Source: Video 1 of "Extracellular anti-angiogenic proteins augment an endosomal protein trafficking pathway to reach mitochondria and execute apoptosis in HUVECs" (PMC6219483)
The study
The authors work with cultured human umbilical vein endothelial cells (HUVECs). Earlier work found that the extracellular anti-angiogenic proteins angiostatin and isthmin are endocytosed and later found in mitochondria; the authors ask by what route they get there.

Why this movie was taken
It is part of the basic description of endosomes and mitochondria in living cells; no protein or drug treatment is stated for it. Late endosomes are green (Rab7-GFP, delivered by baculovirus) and mitochondria are red (MitoTracker); yellow is where the two signals overlap in the image. It is a single small field, filmed by live spinning-disk confocal microscopy at 37 °C, one frame every 15 s, with the printed clock (min:s) running from 00:00 to 11:15. The scale bar is probably 1 µm, as in the matching figure panel; the movie itself gives no value. The text and the supplementary list describe the numbered movies differently, so which green/red sequence this is remains slightly unsure.

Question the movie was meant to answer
How are late endosomes and mitochondria positioned relative to each other over time, and does this change?

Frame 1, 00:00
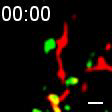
These endothelial cells sort what they swallow through endosomes, and Rab7-GFP marks the late ones. Rab7 is a small GTPase that, when GTP-bound, recruits effectors for motor-driven transport along microtubules, tethering and fusion with lysosomes. MitoTracker marks the mitochondria, tubules that themselves move, fuse and divide. In other cells, late endosomes and mitochondria form membrane contacts that can pass lipids, cholesterol or ions and, with Rab7 GTP hydrolysis, can influence mitochondrial fission. The movie asks whether the two organelles merely pass each other or stay together, since lasting contact could give endocytosed proteins a way into mitochondria; no such cargo is labelled here.

At the start, several late endosomes already lie close to mitochondria. One large endosome, roughly 0.8 µm across if the bar is 1 µm, sits beside the widened part of a long, thin mitochondrion, with a narrow gap between them. A smaller, elongated endosome lies by that mitochondrion's opposite tip, and its far end carries MitoTracker signal too. Another abuts the neighbouring mitochondrion, and the two markers overlap strongly on a lower tubule, while a few endosomes stand apart. At light-microscope resolution, overlap means proximity, perhaps one organelle above the other, and does not prove contact or fusion. One frame cannot show whether these pairings last.

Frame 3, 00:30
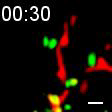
The late endosomes keep their places beside mitochondria over these 30 s while changing shape, more like organelles held locally than cargo passing by on a microtubule. The large Rab7 body beside the long mitochondrion broadens until it touches the tubule at 00:15, then resolves into two lobes, the nearer one still next to the mitochondrion. My "one large endosome" may therefore have been two clustered vesicles; fission is possible, but two vesicles rolling apart would look the same.

The endosome at the opposite tip also shows two lobes, and only the outer one keeps overlapping MitoTracker signal. On the neighbouring mitochondrion, a faint pair of Rab7 spots becomes one bright, elongated body still abutting the tubule, through merging, clustering or movement into focus. The long mitochondrion's widened part now joins the shaft at a narrow kink near the endosome, but the tubule looks continuous, so this is not division. Tethering is plausible, though 30 s is too short to establish it.

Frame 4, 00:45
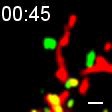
The late endosomes stay beside their mitochondria for another 15 s while rearranging locally, which fits tethering or confinement better than passing transport. The two Rab7 lobes beside the long mitochondrion close back into one compact body next to the kink. This makes the fission I suggested unlikely; two clustered vesicles shifting against each other explain it better, though fusion cannot be excluded. The elongated endosome on the neighbouring mitochondrion tilts, but its base stays on the tubule, as if anchored at one end.

A small free endosome lower down shifts about 0.3 µm (if the bar is 1 µm) and now carries some MitoTracker signal. The outer lobe at the long mitochondrion's tip also overlaps more. However, MitoTracker brightens in several separate mitochondria at once, probably through focus, so greater overlap need not mean closer contact. Similarly, the faint bridge now linking the long mitochondrion to the fragment beyond its upper end may be a thin tubule coming into view rather than new fusion.

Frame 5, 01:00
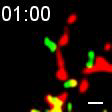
The late endosomes keep hold of the same mitochondrial sites while the rest of each body swings or stretches, the pattern expected of attachment at one end. The Rab7 body beside the long mitochondrion opens from a compact block into a slanted rod about 1 µm long (if the bar is 1 µm). Its near end now meets the tubule at the kink, with a trace of MitoTracker overlap along that edge. Two linked vesicles pivoting, or one endosome being pulled by motors, would both look like this. The endosome on the neighbouring mitochondrion thins into a dumbbell, and its base, now slightly overlapping, stays on the tubule.

The small free endosome loses most of its MitoTracker overlap, so that association was brief or a focus effect. The faint bridge to the upper mitochondrial fragment also disappears, which gives no support for stable fusion; a thin tubule leaving focus explains it as well as a break. The kink remains narrow but joined.

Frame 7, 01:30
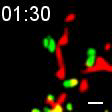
The late endosomes rearrange against the mitochondria, and the long mitochondrion itself comes close to losing continuity. At 01:15 MitoTracker at its kink falls to about half the shaft's level, then recovers by 01:30. A thin neck that stretches or briefly leaves focus explains this better than fission, because the tubule is whole again 15 s later.

On the lower, forked mitochondrion, Rab7 overlapped much of the tubule until 01:15, but by 01:30 a small round endosome sits at the tip of one arm and the rest of the Rab7 signal lies at the base, leaving MitoTracker alone between them. The two markers can therefore separate within 15 s, which suggests endosomes lying on or over the tubule rather than a merged compartment. The Rab7 signal may have divided, slid along the mitochondrion or partly left focus.

Beside the long mitochondrion, the slanted rod pinches at 01:15 and then resolves into two parallel bodies, faintly linked. This second opening strengthens the clustered-vesicle reading, though a folded endosome is possible. The nearer body stays at the kink, with only a trace of overlap. The endosome on the neighbouring mitochondrion thickens but keeps its overlapping base, and the tip pairing persists, so association at these sites has now lasted 90 s.

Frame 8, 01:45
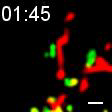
The late endosome beside the long mitochondrion now seems to shift along the tubule while staying beside it, so its hold is looser than the fixed attachment at the kink I proposed. The nearer Rab7 body lies parallel to the shaft, centred about 0.35 µm (if the bar is 1 µm) farther from the kink, with only a sliver of gap. Its outer partner is replaced by a faint spot at the opposite end. That vesicle may have swung round and partly left focus, or the pair may have partly merged; a 15 s step cannot separate these.

The mitochondrion thickens at the kink into a smooth bend, so the earlier narrowing was reversible or a focus effect, not progressing fission. On the forked mitochondrion, the small endosome now overlaps MitoTracker across most of its body, while overlap at the base shrinks. The tip pairing and the overlapping base on the neighbouring mitochondrion both persist, now for 105 s.

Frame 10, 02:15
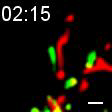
The late endosome beside the long mitochondrion extends along the shaft toward the bulbous tip, consistent with motors pulling one end along a microtubule parallel to the tubule. By 02:00 it is a dumbbell whose leading lobe has advanced about 0.35 µm (if the bar is 1 µm) while the rear has barely moved. By 02:15 it is a smooth rod with a faint tail, the rear following slightly. Two vesicles lining up could look similar; the outer spot is gone, perhaps merged or out of focus. The rear now tilts away from the shaft, which further weakens my idea of an anchor at the kink.

The endosome at the tip rotates, opening a gap to the long mitochondrion, but its outer lobe keeps its MitoTracker overlap, so only part of that pairing holds. On the forked mitochondrion, the round endosome gives way to thin Rab7 signal along the arm, through stretching, sliding or focus. The neighbouring mitochondrion's overlapping base persists at 135 s.

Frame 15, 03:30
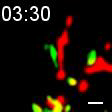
The late endosome beside the long mitochondrion stops advancing and keeps its place along the shaft for 75 s, so the motor-driven run I proposed at 02:15 was brief at most. Its body tapers into a thin tail leaning toward the shaft, probably a membrane tubule pulled from one end. A faint Rab7 spot appears beside the other end at 03:30, perhaps a vesicle returning to focus.

At the mitochondrion's tip, the other endosome's inner lobe narrows to a stalk by 02:30 and is gone by 03:30, through retraction, release or focus. The compact body left behind overlaps MitoTracker almost throughout.

On the neighbouring mitochondrion, the endosome's base lifts about 0.2 µm (if the bar is 1 µm), mostly by 03:15, and keeps its overlap. From 02:30 the MitoTracker signal in that base resolves into a patch separate from the tubule, so my anchor there looks wrong: the signal travels with the endosome, perhaps as an attached or captured mitochondrial fragment or as dye inside it. The equally bright Rab7 body beside the long mitochondrion carries almost no MitoTracker, so simple bleed-through is unlikely.

The upper mitochondrial fragment elongates toward the long mitochondrion, nearly joining it; fusion is possible but unproven.

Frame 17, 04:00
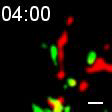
The late endosomes hold their places beside mitochondria for another 30 s, while MitoTracker signal weakens across the field by nearly 30%. The long mitochondrion's shaft thins and dims between its two ends, and other mitochondria shrink or fade too. Most of the loss comes in the single step to 03:45, too abrupt for bleaching, and Rab7 falls much less, so a small focus shift that affects the mitochondria more is the likeliest cause; a drop in membrane potential cannot be excluded. The lower overlap on the tip endosome and on the base of the endosome near the neighbouring mitochondrion therefore need not mean separation. The upper fragment's gap widens again, giving no support for the fusion I considered.

The endosome beside the long mitochondrion swings nearly parallel to the shaft as its tail shortens by about 0.2 µm (if the bar is 1 µm), as if tension on the tail had eased. The faint spot near its other end vanishes at 03:45 and reappears farther off, probably a separate vesicle crossing the focal plane. Another faint Rab7 spot emerges beside the tip endosome and brightens by 04:00, through budding, arrival or focus. At the forked mitochondrion, a small separate endosome closes up to the overlapping Rab7 mass.

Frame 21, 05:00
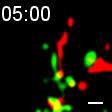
The late endosome beside the long mitochondrion sends out a thin membrane tubule, probably drawn along a microtubule by motors that Rab7 effectors recruit. At 04:15 its tail reaches the mitochondrion's bulbous tip, where the markers begin to overlap. By 04:30 Rab7 signal continues past the tip to the faint spot near the other endosome, and by 04:45–05:00 it runs almost unbroken to that endosome, so the strand may link two late endosomes as well as touch a mitochondrion. The body follows by about 0.5 µm (if the bar is 1 µm) and slims, as if feeding membrane into the tubule, so the tail shortening at 04:00 was only a pause.

Rab7 then builds up at the mitochondrial tip, and the overlap there lasts 45 s, consistent with contact but not proof of it. The strand may be one tubule or vesicles joined end to end; its faint extension toward the forked mitochondrion could be either. Beside that mitochondrion, the small endosome is joined to the overlapping Rab7 mass by a bridge from 04:30, which is thick by 05:00; tethering or blur between close neighbours could give this, and fusion is unproven.

The endosome by the neighbouring mitochondrion swells, and its MitoTracker overlap moves from base to centre, further weakening a fixed basal anchor. The long mitochondrion's shaft brightens again, favouring focus over bleaching for its earlier dimming.

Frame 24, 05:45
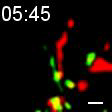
The late endosome beside the long mitochondrion appears to be moving membrane through its tubule to the mitochondrial tip. The original body shrinks from roughly 1.1 to 0.7 µm (if the bar is 1 µm) while Rab7 gathers into a compact body at the tip, still joined to it by a thin neck. Relative to the other endosomes, the upper body has lost more than half its Rab7 signal since 04:00 as the tip gained a similar amount, so flow along one tubule fits well. Vesicles sliding together could look the same, and Rab7 itself may be redistributing. Overlap at the tip has now lasted 90 s, about the average for mitochondria–lysosome contacts in human neurons (88 s; PMC7985376), yet the new body lies mostly beside the mitochondrion.

Beyond the tip, the strand reaches toward the forked mitochondrion at 05:15, loses its side spot by 05:30, then shortens and fades, through retraction, breakage or focus. The bridge between the small endosome and the Rab7 mass on that mitochondrion thins by 05:30 and is gone by 05:45, so that link was reversible.

The nearby tip endosome turns its MitoTracker-overlapping end toward the round mitochondrion, coming within about 0.15 µm by 05:30, but the gap reopens by 05:45. The endosome by the neighbouring mitochondrion shrinks again, so its swelling was transient or a focus effect. That mitochondrion has drawn in its thin arm by 0.3–0.4 µm since 03:15, so their separation is partly the mitochondrion's own doing.

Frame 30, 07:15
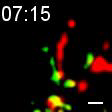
The late endosome at the long mitochondrion's tip settles there while its membrane keeps remodelling. Marker overlap at the tip has lasted 180 s, which strengthens the case for tethering, although it is now a narrow strip along the facing edge. The upper body stays joined by its neck and shrinks little further, so the membrane flow I proposed at 05:45 has slowed or stopped. Beyond the tip, the strand thickens by 06:15, bends toward the nearby tip endosome and seems to touch it faintly for a second time at 06:45–07:00, then shortens. This is probably a probing tubule, though focus could mimic the break.

Beside the forked mitochondrion, the small endosome rejoins the overlapping Rab7 mass by a bridge at 06:30 and stays linked for 45 s. Rab7-dependent tethering could do this, but fusion is unproven. The endosome by the neighbouring mitochondrion extends a short tail at 07:15, while that mitochondrion's thin arm, shortened further, stops retracting by about 06:45.

A Rab7 spot brightens in place about 0.6 µm (if the bar is 1 µm) from the long mitochondrion, probably rising into focus, so staying put does not require mitochondrial contact.

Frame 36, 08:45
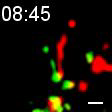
The late endosome at the long mitochondrion's tip consolidates into one rounded body and stays there. Its outward spur shortens and is gone by 08:00, while the upper body loses its swollen end and becomes an even stalk that still joins it. The stalk keeps about the same Rab7 signal and width over these 90 s, which supports my view that the flow toward the tip has stopped. Marker overlap here has now lasted 270 s, the best case for tethering so far. Even so, the free Rab7 spot also stays put throughout, so stability alone does not prove contact.

The bridge beside the forked mitochondrion holds until 08:30 and is gone by 08:45, leaving the small endosome separate for a second time; reversible tethering now fits better than full fusion.

The nearby tip endosome drifts farther from the round mitochondrion, to a gap of about 0.3 µm (if the bar is 1 µm), but keeps its MitoTracker-positive end, so that signal seems to belong to the endosome or to something attached to it. The tail near the neighbouring mitochondrion disappears, so it was transient or left focus.

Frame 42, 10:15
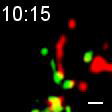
The late endosome at the long mitochondrion's tip stays put for another 90 s, and marker overlap there has now lasted 360 s. Its body narrows and nudges about 0.1 µm toward the tubule (if the bar is 1 µm), with the overlap now nearer its top, as if it rocks around a held contact. The stalk ends about as long and thick as it began, so a stable tubule still fits.

The small endosome beside the forked mitochondrion joins the overlapping Rab7 mass a third time from 09:15, by a broad neck that thins by 09:45, and is separate by 10:15. Repeated joining and leaving is further support for reversible tethering, though blur could bridge close neighbours. The endosome by the neighbouring mitochondrion rounds up and eases off it, opening a small gap but keeping its MitoTracker-positive lower end, so that signal again travels with the endosome.

The free Rab7 spot drifts only about 0.15 µm, so even this unpaired endosome is confined, perhaps by crowding or the cytoskeleton.

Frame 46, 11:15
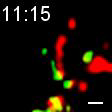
The late endosome at the long mitochondrion's tip pulls in its free end while holding the mitochondrial side, which again suggests an attachment there. Its outer end fades and briefly returns, then by 11:00 is about 0.3 µm shorter (if the bar is 1 µm), through retraction or focus. Marker overlap has now lasted 420 s, and the stalk persists, supporting a stable tubule.

The nearby tip endosome shows MitoTracker across most of its body at 10:45–11:00, then again only at the end facing the round mitochondrion. It stays 0.3–0.5 µm from that mitochondrion throughout, so this changing overlap comes from signal carried by the endosome, not from a contact forming or breaking. The neighbouring mitochondrion extends slightly beneath its endosome again, by about 0.2 µm, but no lasting contact forms. The free Rab7 spot stays in place and shrinks at the end, probably through focus.

Over the whole movie, late endosomes remodel beside mitochondria, and some pairings last minutes while others are brief. This is compatible with tethering, but the movie shows neither fusion nor cargo transfer.

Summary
Rab7 in its GTP-bound form recruits motor and tethering effectors, so late endosomes can both move and be held in place. In these endothelial cells, they remodelled beside mitochondria without travelling far. At 00:00, several already lay close to mitochondria. The large endosome beside the long mitochondrion opened and closed between 00:30 and 01:45, probably as clustered vesicles, then stretched along the shaft by 02:15. From 04:15 its thin tubule reached the mitochondrial tip, where Rab7 built up by 05:45 while the original body lost more than half its signal. This suggests membrane flow, though sliding vesicles or Rab7 redistribution could look similar; little more moved afterwards. The tip pairing persisted to 11:15 with its stalk intact.

Elsewhere, associations loosened or fluctuated. The forked mitochondrion's overlap rearranged by 01:30. The neighbouring mitochondrion's endosome lifted away between 02:15 and 03:15 while retaining MitoTracker signal, and that mitochondrion then drew in its thin arm by 0.4–0.5 µm (if the bar is 1 µm) by 06:45. A small endosome joined and left the Rab7 mass at the forked mitochondrion three times between 04:30 and 10:15. Motors, tethering and crowding could together produce this behaviour, but none was measured.

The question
The movie answers this partly. Late endosomes lie beside or overlap mitochondria throughout, and their positions change over seconds to minutes. About a third of the Rab7 area overlaps MitoTracker on average, against about a tenth when one marker's image is displaced, so the proximity in this field is not just crowding; MitoTracker carried by endosomes adds to that figure. The clearest change is at the long mitochondrion: the endosome is separated from its upper part by a narrow gap at 00:00, touches it at 00:15, runs alongside the shaft at 03:30, and overlaps the tip from 04:15 through 07:15 to 11:15, about 420 s. Mitochondria–lysosome contacts in human neurons average 88 s (PMC7985376), so this is a long pairing. The neighbouring mitochondrion's endosome instead moves off the tubule from 02:15 to 03:15, and the tip endosome's gap to the round mitochondrion widens from about 0.15 µm at 05:30 to nearly 0.5 µm at 11:15.

Prolonged proximity is therefore clear, and tethering is plausible. Membrane contact, fusion and protein transfer are not shown, because optical overlap cannot resolve contact and no cargo is labelled. One small field also cannot show how common these pairings are.

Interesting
First, the late endosome's tubule appears to relocate its membrane to a mitochondrial tip (04:15–05:45). This could establish a contact site. I am moderately confident in the relocation, less so in its purpose. The strand also reached toward the nearby tip endosome twice (04:45–05:00 and 06:45–07:00), so it may have been seeking another endosome. Faster volumetric imaging with a membrane label, brief nocodazole treatment and correlative electron microscopy could test flow, microtubule dependence and contact.

Second, MitoTracker signal travels with two endosomes, near the long mitochondrion's tip and beside the neighbouring mitochondrion, where it separates from the tubule from 02:30. Attached fragments, captured mitochondrial material or dye inside the endosome could explain it; Rab7 is known to control delivery of mitochondria-derived vesicles to late endosomes (PMC10916030). Equally bright Rab7 bodies without MitoTracker argue against bleed-through. I am fairly sure of the association but not its origin. Genetically encoded matrix and outer-membrane markers, with single-dye controls, would help.

Third, the long mitochondrion appears to shorten by about 0.9 µm (if the bar is 1 µm) from its upper end, away from the paired endosome, between 00:00 and 11:15. More than half of this comes by 02:15, around when the faint bridge to the upper fragment disappears (01:00). Fission there, retraction or tilting out of focus could do this; confidence is low. Volumetric imaging, comparing paired and unpaired mitochondria, would test whether endosomes matter.

